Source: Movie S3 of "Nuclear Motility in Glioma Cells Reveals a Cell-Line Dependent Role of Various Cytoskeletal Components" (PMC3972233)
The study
The authors confine rat C6 and human U87 glioma cells to narrow printed strips of fibronectin, which makes the cells long and bipolar, and film how the nucleus and the cell move. They test the parts played by actin, microtubules, motor proteins and the centrosome.

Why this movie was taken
It is part of the live imaging of nucleus and centrosome in the same cell. It shows an untreated C6 cell stably expressing GFP-centrin-2 (green, marks the centrosome), with DNA stained by Hoechst before imaging (blue, marks the nucleus). The cell sits on a 200 × 5 µm fibronectin rectangle; the strip and the cell outline are not shown in these channels. Single panel, 140 frames, with a printed clock in whole hours running from 0 to 11 hrs. The methods give 5 min between frames for time-lapse imaging in general, but the interval is not stated for this movie. Scale bar 20 µm.

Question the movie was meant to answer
How do the nucleus and the centrosome move over time, and how are their positions related?

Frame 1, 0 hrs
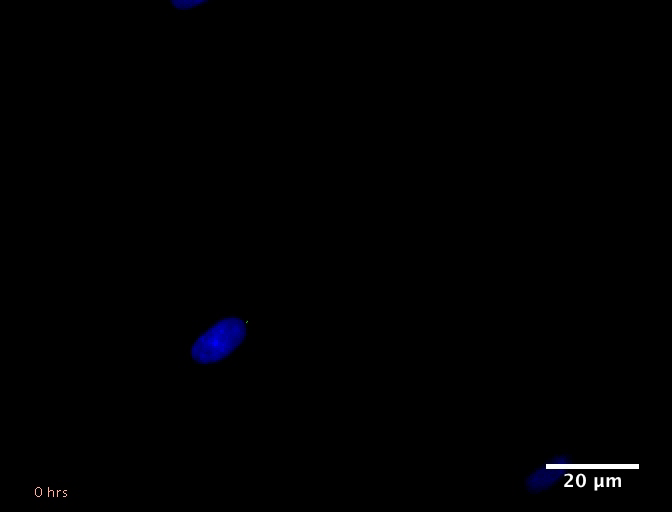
This glioma cell is stretched along a fibronectin strip narrower than a typical spread cell, so its nucleus and centrosome have essentially one axis to move along. The centrosome, marked by GFP-centrin-2 in its centrioles, normally anchors and organises microtubules. Dynein and kinesins working on those microtubules, together with actomyosin contraction, can pull or push the nucleus through linker proteins in its envelope. In many migrating cells, including neurons, the centrosome leads and the nucleus follows, but in other cells the nucleus moves independently of it. Following both in one untreated cell tests whether the centrosome's position predicts where the nucleus goes.

At the start, the cell is in interphase: Hoechst shows a smooth, oval nucleus about 13 µm long, with dispersed chromatin and a few denser foci. The centrosome sits about a micrometre or less beyond one pole of the nucleus, and its signal resolves into two close spots, probably a centriole pair. The nucleus is elongated obliquely, as is the neighbouring nucleus that is fully in view, so the strips probably run along that diagonal. The centrosome therefore lies on one side of the nucleus along the likely axis of movement, but a single frame cannot say whether that side is the front.

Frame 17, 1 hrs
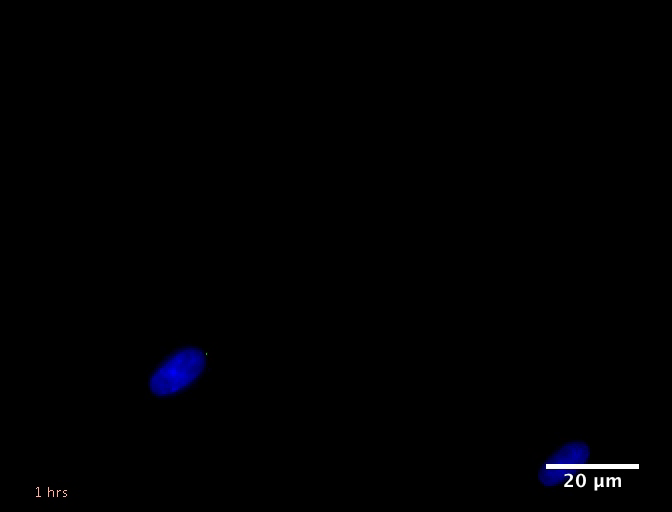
The nucleus travels away from the centrosome, and the centrosome follows at its rear pole. Both are displaced about 11 µm in the same direction. The gap averages under a micrometre but is not fixed: it opens to about 1.5 µm when the nucleus steps ahead, and once closes so far that the centrosome lies over the nuclear margin. The two therefore probably remain coupled, with some play, perhaps by microtubules, dynein and envelope linkers. A centrosome pulling from the front cannot explain this run. Rear actomyosin contraction, or motors acting on microtubules that extend ahead of the nucleus, could. The hidden cell outline leaves open whether the nucleus is sliding inside the cell or the whole cell is crawling.

Progress is uneven: a slow start, a faster advance, a near-halt, then another step of about 4 µm. The nucleus keeps its shape and tilt, with no sign of gross squeezing. The neighbouring nuclei move the opposite way along a parallel diagonal, which rules out stage drift as the main cause and strengthens the inferred strip direction. The original neighbour leaves and another takes its place, so the one now present is a different nucleus.

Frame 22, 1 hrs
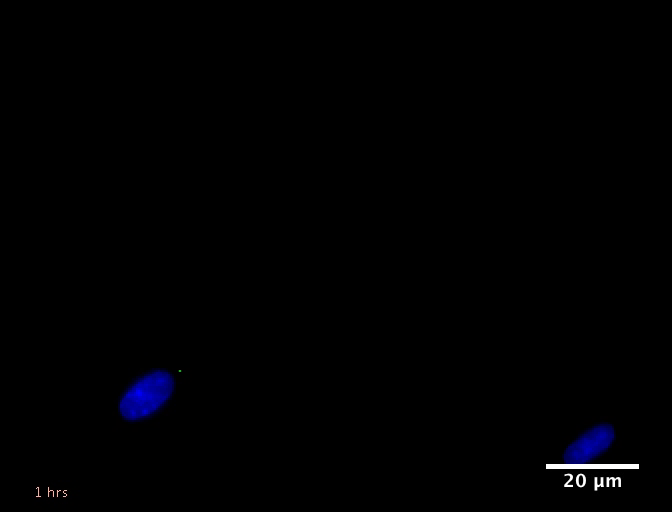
The nucleus keeps travelling away from its centrosome and speeds up, so the two begin to separate slightly. It advances about 8 µm, slowly at first and then roughly 2 µm per frame, while the centrosome covers only about 7 µm in the same direction. The gap at the rear pole therefore opens from under a micrometre to roughly 2 µm, growing with each of the last three nuclear steps. The link appears to have slack rather than being rigid.

The lag suggests that force acts on the nucleus, or on the cytoplasm around it, with the centrosome drawn along behind, perhaps through its microtubules. Pushing from the rear is not excluded. At 5 min between frames, which the clock confirms, the nucleus averages about 20 µm/h. It keeps its oval shape and orientation, so it glides without obvious turning or squeezing. The neighbouring nucleus again moves the opposite way, so stage drift remains an unlikely explanation.

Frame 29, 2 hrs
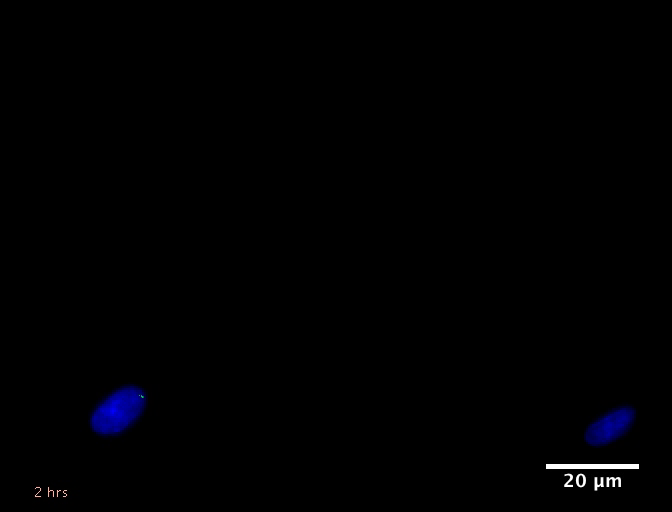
The nucleus slows, and the centrosome catches up with it and slides over or under its rear end. The nucleus first advances about 2 µm per frame, nearly stops, takes another short step and then creeps, covering about 7 µm in all. The centrosome travels almost 10 µm the same way. It starts to gain while the nucleus is still moving fast, and closes most of the distance in two steps of nearly 2 µm just after the first pause, when the nucleus makes only 1 µm or less. It then stays over the rear margin of the nucleus, with its two spots again resolved. This overlap is a projection and does not mean the centrosome enters the nucleus.

The lag was therefore temporary, supporting a slack but persistent link. Dynein on the nuclear envelope may be reeling in the centrosome along its microtubules, or rear contraction may be carrying it forward as the nucleus stalls; the frames cannot separate these. Either way, the centrosome remains on the trailing side and does not lead.

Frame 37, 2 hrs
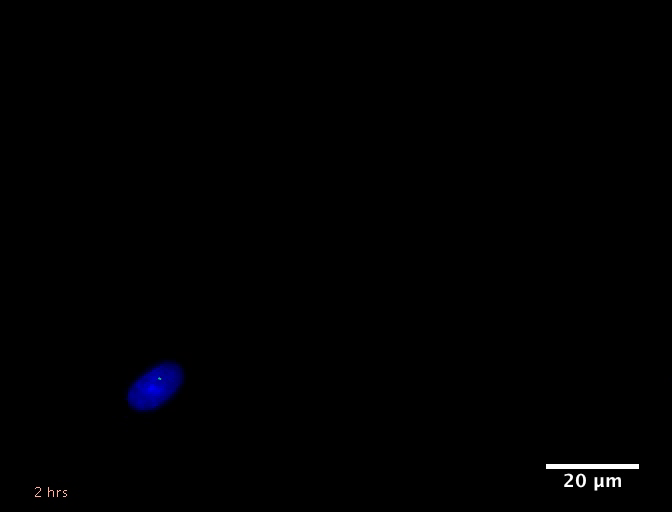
The nucleus reverses and heads back along the strip axis, gaining on its centrosome, which now lies ahead. It first edges about 2 µm further in the old direction and hovers, then jumps back about 4 µm in one frame and covers nearly 11 µm in all. The centrosome reverses too, but moves only about 7 µm. In projection it therefore shifts from the margin of the nucleus to near its middle, slightly to one side and still about 2 µm ahead of the nuclear centre.

The centrosome sat on the new front side at the turn, so dynein pulling the nucleus toward it could have helped start the run. The nucleus moves faster from the first step, however, so the centrosome is not towing it at a fixed distance. Motors on microtubules extending beyond the centrosome, or a switch in which end of the cell contracts, could both do this. The centrosome's "trailing" position therefore reflected the direction of travel rather than a fixed order. Stage drift cannot explain the shift between two structures in one cell.

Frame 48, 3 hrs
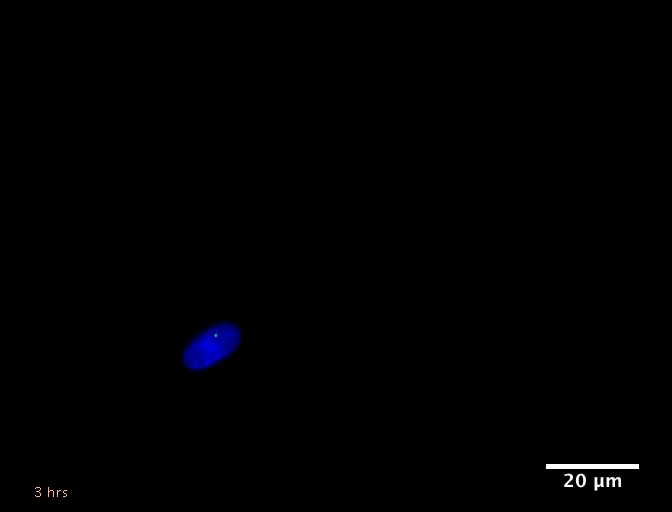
The nucleus keeps running in its new direction along the strip, and the centrosome now keeps pace over its front half. Both end about 15 µm further on, but they get there in separate steps. First the nucleus advances about 3 µm while the centrosome barely moves and so slips behind the nuclear middle. The centrosome then jumps about 3 µm as the nucleus nearly pauses, regaining its place 1–2 µm ahead of the nuclear centre. After that they move largely together, with the fastest stretch, about 5 µm over two frames, near the end.

This catch-up supports the slack but persistent link, perhaps dynein on the envelope pulling on centrosomal microtubules. Once recoupled, they could also be carried together by actomyosin flow or by the whole cell crawling. The nucleus again moves first, so the centrosome's forward position does not show that it leads. No neighbouring nucleus is in view to check for drift, but drift cannot produce the slip and recovery between the two.

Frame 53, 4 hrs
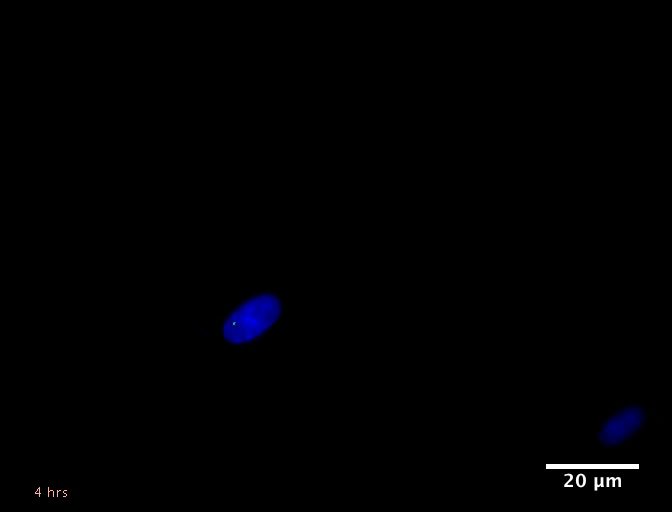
The nucleus overtakes its centrosome again without changing direction, so the centrosome goes from leading to trailing. The nucleus advances about 10 µm at a fairly steady 1.5–2.5 µm per frame, while the centrosome covers only 4–5 µm. The centrosome almost halts early on, shifting sideways instead, and speeds up only near the end. It starts about 2 µm ahead of the nuclear centre and finishes nearly 4 µm behind.

The nucleus does not slow after passing the centrosome, although dynein pulling it toward the centrosome should then act as a brake. The net force probably comes from elsewhere, such as motors on microtubules reaching ahead or actomyosin. Whole-cell crawling may contribute but cannot alone explain the slip. The previous note's "recoupling" was therefore brief, and the link has several micrometres of slack. The centrosome's late speed-up may mean that slack is running out. A newly arrived neighbouring nucleus moves the opposite way, which argues against stage drift.

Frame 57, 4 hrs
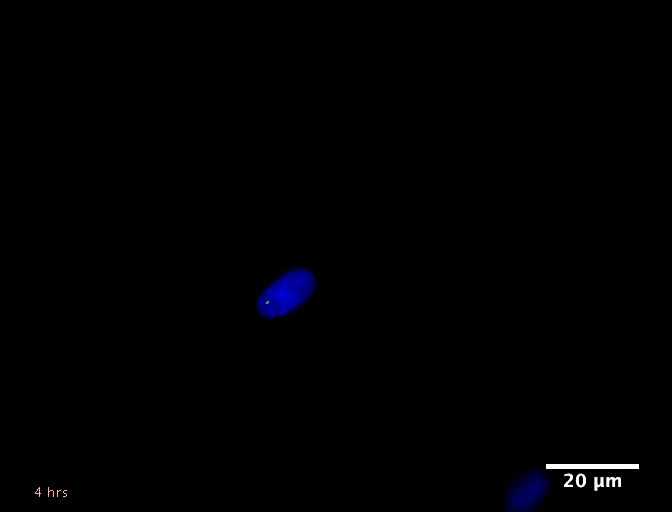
The nucleus keeps running along the strip, and the centrosome now travels with it near its rear end instead of falling steadily further behind. The nucleus first jumps about 3 µm while the centrosome makes only half that, stretching its lag behind the nuclear centre from about 4 to 5 µm. The nucleus then slows and the centrosome regains part of the distance, after which both advance about 2.5 µm per frame. Overall the nucleus covers about 9 µm and the centrosome just over 8 µm.

This supports the earlier guess that the slack in their link was running out: once taut, microtubules and envelope-bound dynein could tow the centrosome. Shared cytoplasmic flow or crawling of the whole cell would also match their speeds, though not the initial slip. Again the nucleus moves first, so a pull from a leading centrosome cannot drive this run. The same neighbouring nucleus moves about 25 µm the opposite way, so stage drift is not the cause.

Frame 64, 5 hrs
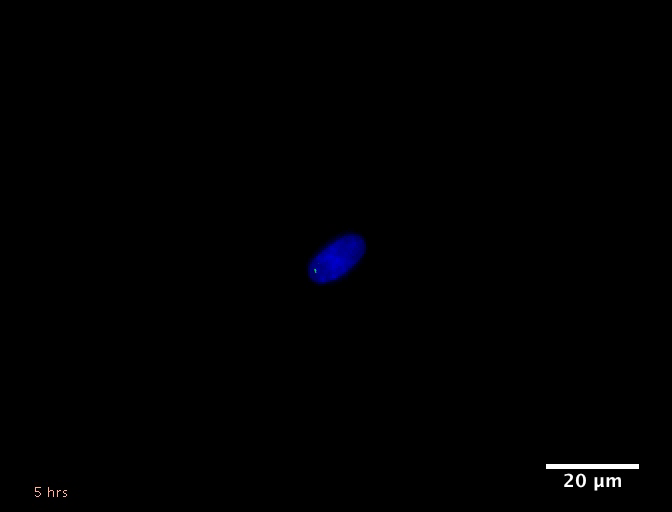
The nucleus keeps running along the strip with its centrosome still behind, and the distance between them stretches and recovers. The nucleus covers about 13 µm, fastest early and slower in the middle, and the centrosome about 12 µm. The centrosome first closes to under 4 µm behind the nuclear centre, then drops back to nearly 7 µm, at the nucleus's rear margin, when it halts and shifts sideways. It then advances about 2.5 µm per frame, faster than the nucleus at first, and ends just over 5 µm behind.

This recovery fits an elastic tether, perhaps microtubules and dynein, although rear contraction could also push the centrosome forward. The link was not fully taut at 5 µm, as the last note suggested.

A faint second GFP-centrin-2 spot appears up to about 3 µm ahead of the main one. It may be a centriole wandering from its partner, but a satellite or aggregate is possible. The neighbouring nucleus leaves in the opposite direction, again arguing against stage drift.

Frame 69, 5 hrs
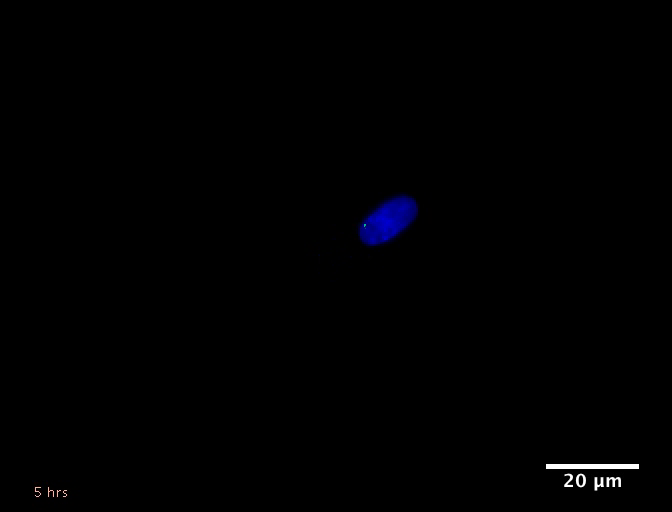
The nucleus and its centrosome accelerate together along the strip, with the centrosome still behind. The nucleus covers about 14 µm, its steps lengthening from roughly 1.5 µm to over 4 µm per frame, or about 50 µm/h if frames are 5 min apart. The centrosome first closes its lag along the strip from over 5 µm to about 4 µm and nearly keeps pace, then slips back to almost 5 µm in the fastest final step.

The steadier spacing at rising speed suggests a shared drive, such as rear contraction, cytoplasmic flow or whole-cell crawling after the tail loosens. A microtubule–dynein tether could also drag the centrosome along. A centrosome this far behind cannot pull the nucleus forward. The nucleus stays oval, so strong squeezing is not evident, but with no neighbour in view, stage drift cannot be checked.

The centrin spots now lie close together, so the earlier faint spot did not become a lasting, wide separation of centrioles.

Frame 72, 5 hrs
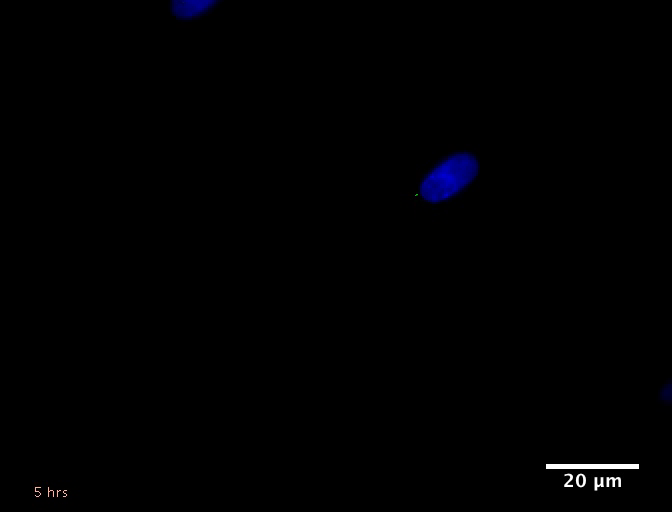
The nucleus makes its fastest run so far and outpaces its centrosome, which ends up just outside the rear of the nucleus. The nucleus covers nearly 16 µm, at about 5–6 µm per frame for two steps and then about 4 µm, averaging roughly 60 µm/h if frames are 5 min apart. The centrosome matches or slightly beats the first step, then drops to about 3.5 µm per frame. Its lag behind the nuclear centre along the strip shrinks to about 4 µm, then grows abruptly to 7 and nearly 8 µm.

The last note's shared drive therefore explains the first step at most. Afterwards force probably acts more strongly on the nucleus, through actomyosin or motors on microtubules reaching ahead, while the link to the centrosome stretches. As the centrosome lags, it also shifts from the nucleus's flank toward its rear pole, as expected if it is being towed, though rear contraction could move it too. Neighbouring nuclei enter from the opposite direction, so stage drift is unlikely to produce this advance.

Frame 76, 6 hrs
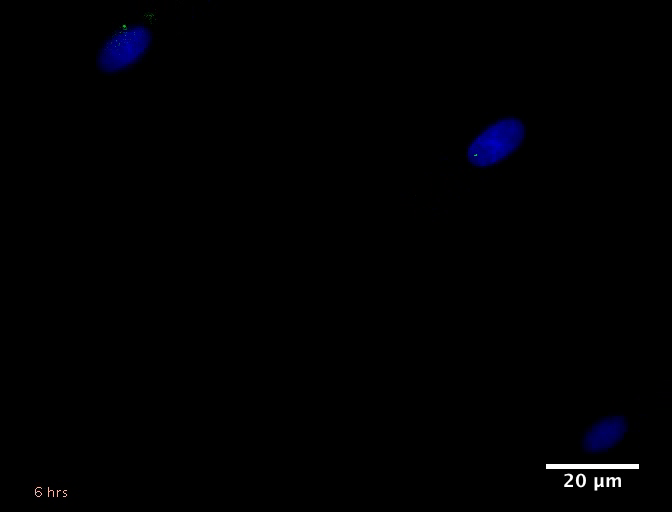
The nucleus slows and its lagging centrosome catches up, slipping back under or over the nuclear rear. The nucleus covers nearly 13 µm in steps that shrink from over 5 µm to under 2 µm, while the centrosome covers about 15 µm. At first they move at equal speed, so the gap stays near its widest. Then the nucleus drops to about 3 µm per frame while the centrosome keeps going at about 5 µm, cutting its lag behind the nuclear centre from nearly 8 to about 5.5 µm. Both then slow together.

The catch-up repeats the earlier behaviour at 2 hrs: the link stretches in fast nuclear runs and shortens when the nucleus slows. A stretched microtubule–dynein tether recoiling would look like this, as would rear contraction or tail retraction still carrying the centrosome forward. Its closing lag shows no pull from the front.

Both neighbouring nuclei move the opposite way. One now shows a GFP-centrin-2 focus on its trailing flank, probably a centrosome, though scattered speckles make this uncertain.

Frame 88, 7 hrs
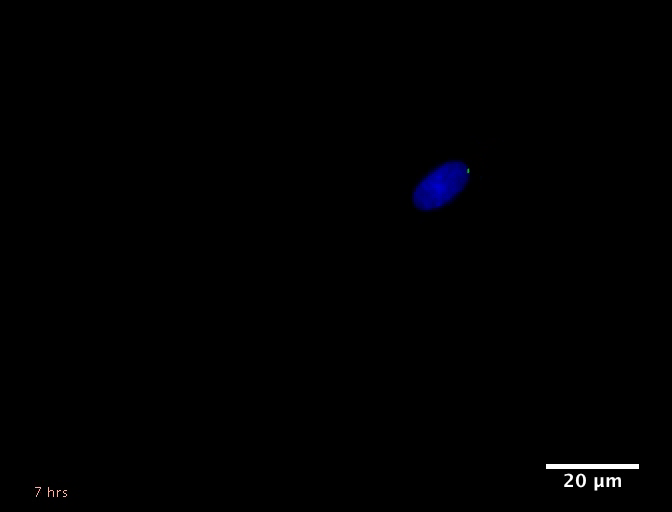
The nucleus stalls, then reverses along the strip, passing its centrosome and leaving it trailing. First the two converge: the nucleus retreats about 2 µm while the centrosome continues almost 2 µm in the old direction. Their separation falls from roughly 4.5 to 1 µm, as a dynein–microtubule pull between them would produce. Whole-cell crawling cannot by itself explain these opposite movements.

After hovering, the nucleus accelerates to over 3 µm per frame and covers about 15 µm net. The centrosome stays nearly still until it lies about 6 µm behind the nuclear centre, then follows at almost the nucleus's speed from the rear margin. Attraction cannot drive the nucleus beyond the centrosome, so actomyosin or motors on microtubules ahead probably take over, with the link tightening late.

As at 2 hrs, the centrosome begins on the new front side but ends up behind, so it is not a lasting leader. The neighbouring nuclei have left view, so stage drift cannot be checked during the final shared movement.

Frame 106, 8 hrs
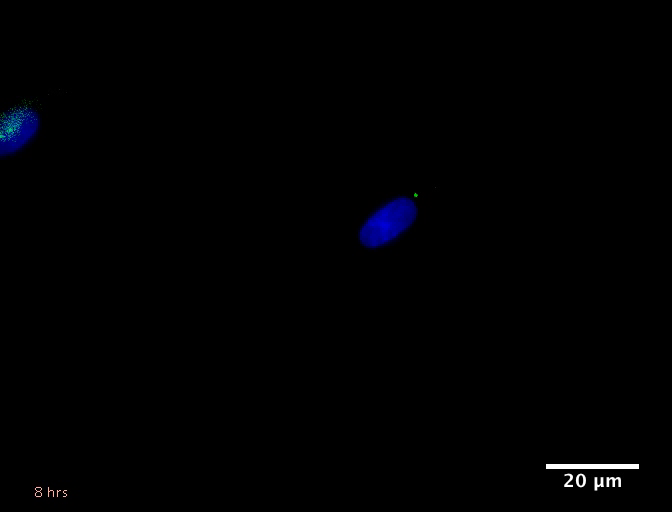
The nucleus keeps running in its reversed direction, but it slows and stalls while its trailing centrosome briefly moves the other way. Nearly 6 µm of its roughly 14 µm advance comes in the first sixth of the interval, with the centrosome keeping pace. It then creeps with small back-steps, pauses, takes a single step of about 3 µm and stalls again.

During the pause the centrosome retreats about 2.5 µm, mostly within one frame, taking the separation from roughly 7 to over 9 µm; the nuclear step then stretches it to about 10 µm, the widest so far. The centrosome then catches up while the nucleus is stalled, ending just outside the rear pole, about 8 µm behind the nuclear centre.

Earlier pauses let the centrosome catch up, so recoil of a tether is not the whole story: the centrosome must also feel a rearward force. Dynein anchored at the rear cortex pulling on microtubules is one candidate, and retrograde actin flow another. Drift cannot create this change in separation. The link is thus probably a balance of competing forces. A smaller GFP-centrin-2 spot repeatedly parts from the main one by up to about 2.5 µm and rejoins it, consistent with one loosely held centriole pair; the retreating main spot moves back to meet it.

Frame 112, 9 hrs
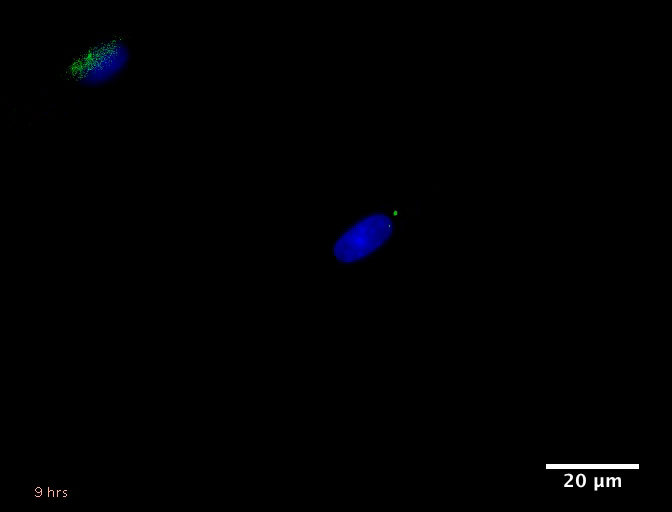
The nucleus creeps on in the same direction, and the centrosome trails it with halting, catch-up movement. The nucleus advances about 6 µm in all, mostly around 1 µm per frame or less, with about 2 µm in the last step. The centrosome first closes its lag from about 8 to 7.5 µm, then stalls and shifts slightly back and sideways as the nucleus creeps on, stretching the lag to nearly 10 µm. It then jumps about 3 µm, outpacing the nucleus.

This hold-and-release again suits opposing forces, perhaps cortical dynein holding the centrosome back until its link to the nucleus wins. A sudden rear contraction or tail release could also carry both forward.

A faint second GFP-centrin-2 spot appears at the nuclear rear, about 3 µm ahead of the main one. It may be a wandering centriole, as at 5 hrs, but one frame cannot exclude a satellite. The neighbouring nucleus moves the opposite way, fastest at first, so stage drift is unlikely.

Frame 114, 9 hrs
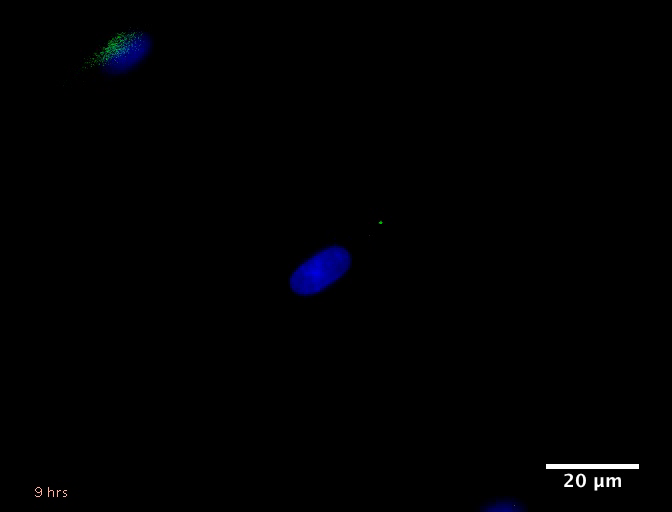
The nucleus breaks away from its centrosome in its fastest steps yet, showing how weakly the two can be coupled. It advances about 5 and then 6.5 µm in successive frames, roughly 70 µm/h if frames are 5 min apart. The centrosome follows by only about 2 and then 1.5 µm, slowing as the nucleus accelerates. Its lag behind the nuclear centre grows from nearly 9 to over 16 µm, the widest so far, with about 9 µm of clear cytoplasm between it and the nuclear rear.

The centrosome's catch-up in the last note was therefore short-lived. A stiffening tether should have braked the nucleus or dragged the centrosome faster, so the link probably slips or lengthens, for example as microtubules grow or motors detach. Actomyosin or motors on microtubules ahead of the nucleus could drive this run.

The faint GFP-centrin-2 spot persists and moves with the main one, 2.5–4 µm ahead, making a wandering centriole more plausible, though a satellite remains possible. The neighbouring nucleus moves the opposite way, arguing against drift.

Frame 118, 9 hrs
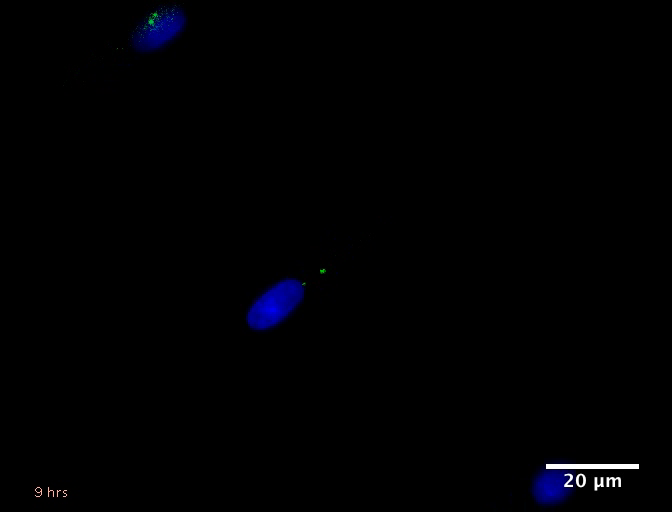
The centrosome now chases the nucleus and recovers part of the distance it lost, so the last run stretched their coupling without ending it. The nucleus slows to roughly 3 µm per frame, covering about 12 µm, while the centrosome speeds up to about 4 µm per frame and covers 16 µm. Its lag behind the nuclear centre falls steadily from over 16 to about 12 µm, leaving about 5 µm to the nuclear rear.

A simple elastic tether should pull less as it shortens, yet the centrosome does not slow. Motors reeling it in along microtubules, or rear contraction and tail retraction sweeping it forward, probably fit better. It still trails, so it is not pulling the nucleus from ahead.

The second GFP-centrin-2 spot stays ahead of the main one, nears it to about 2 µm, then moves out to nearly 5 µm and reaches the nuclear rear. Its persistence favours a wandering centriole, perhaps bound more closely to the nucleus, though a satellite remains possible. Both neighbouring nuclei move the opposite way, arguing against drift.

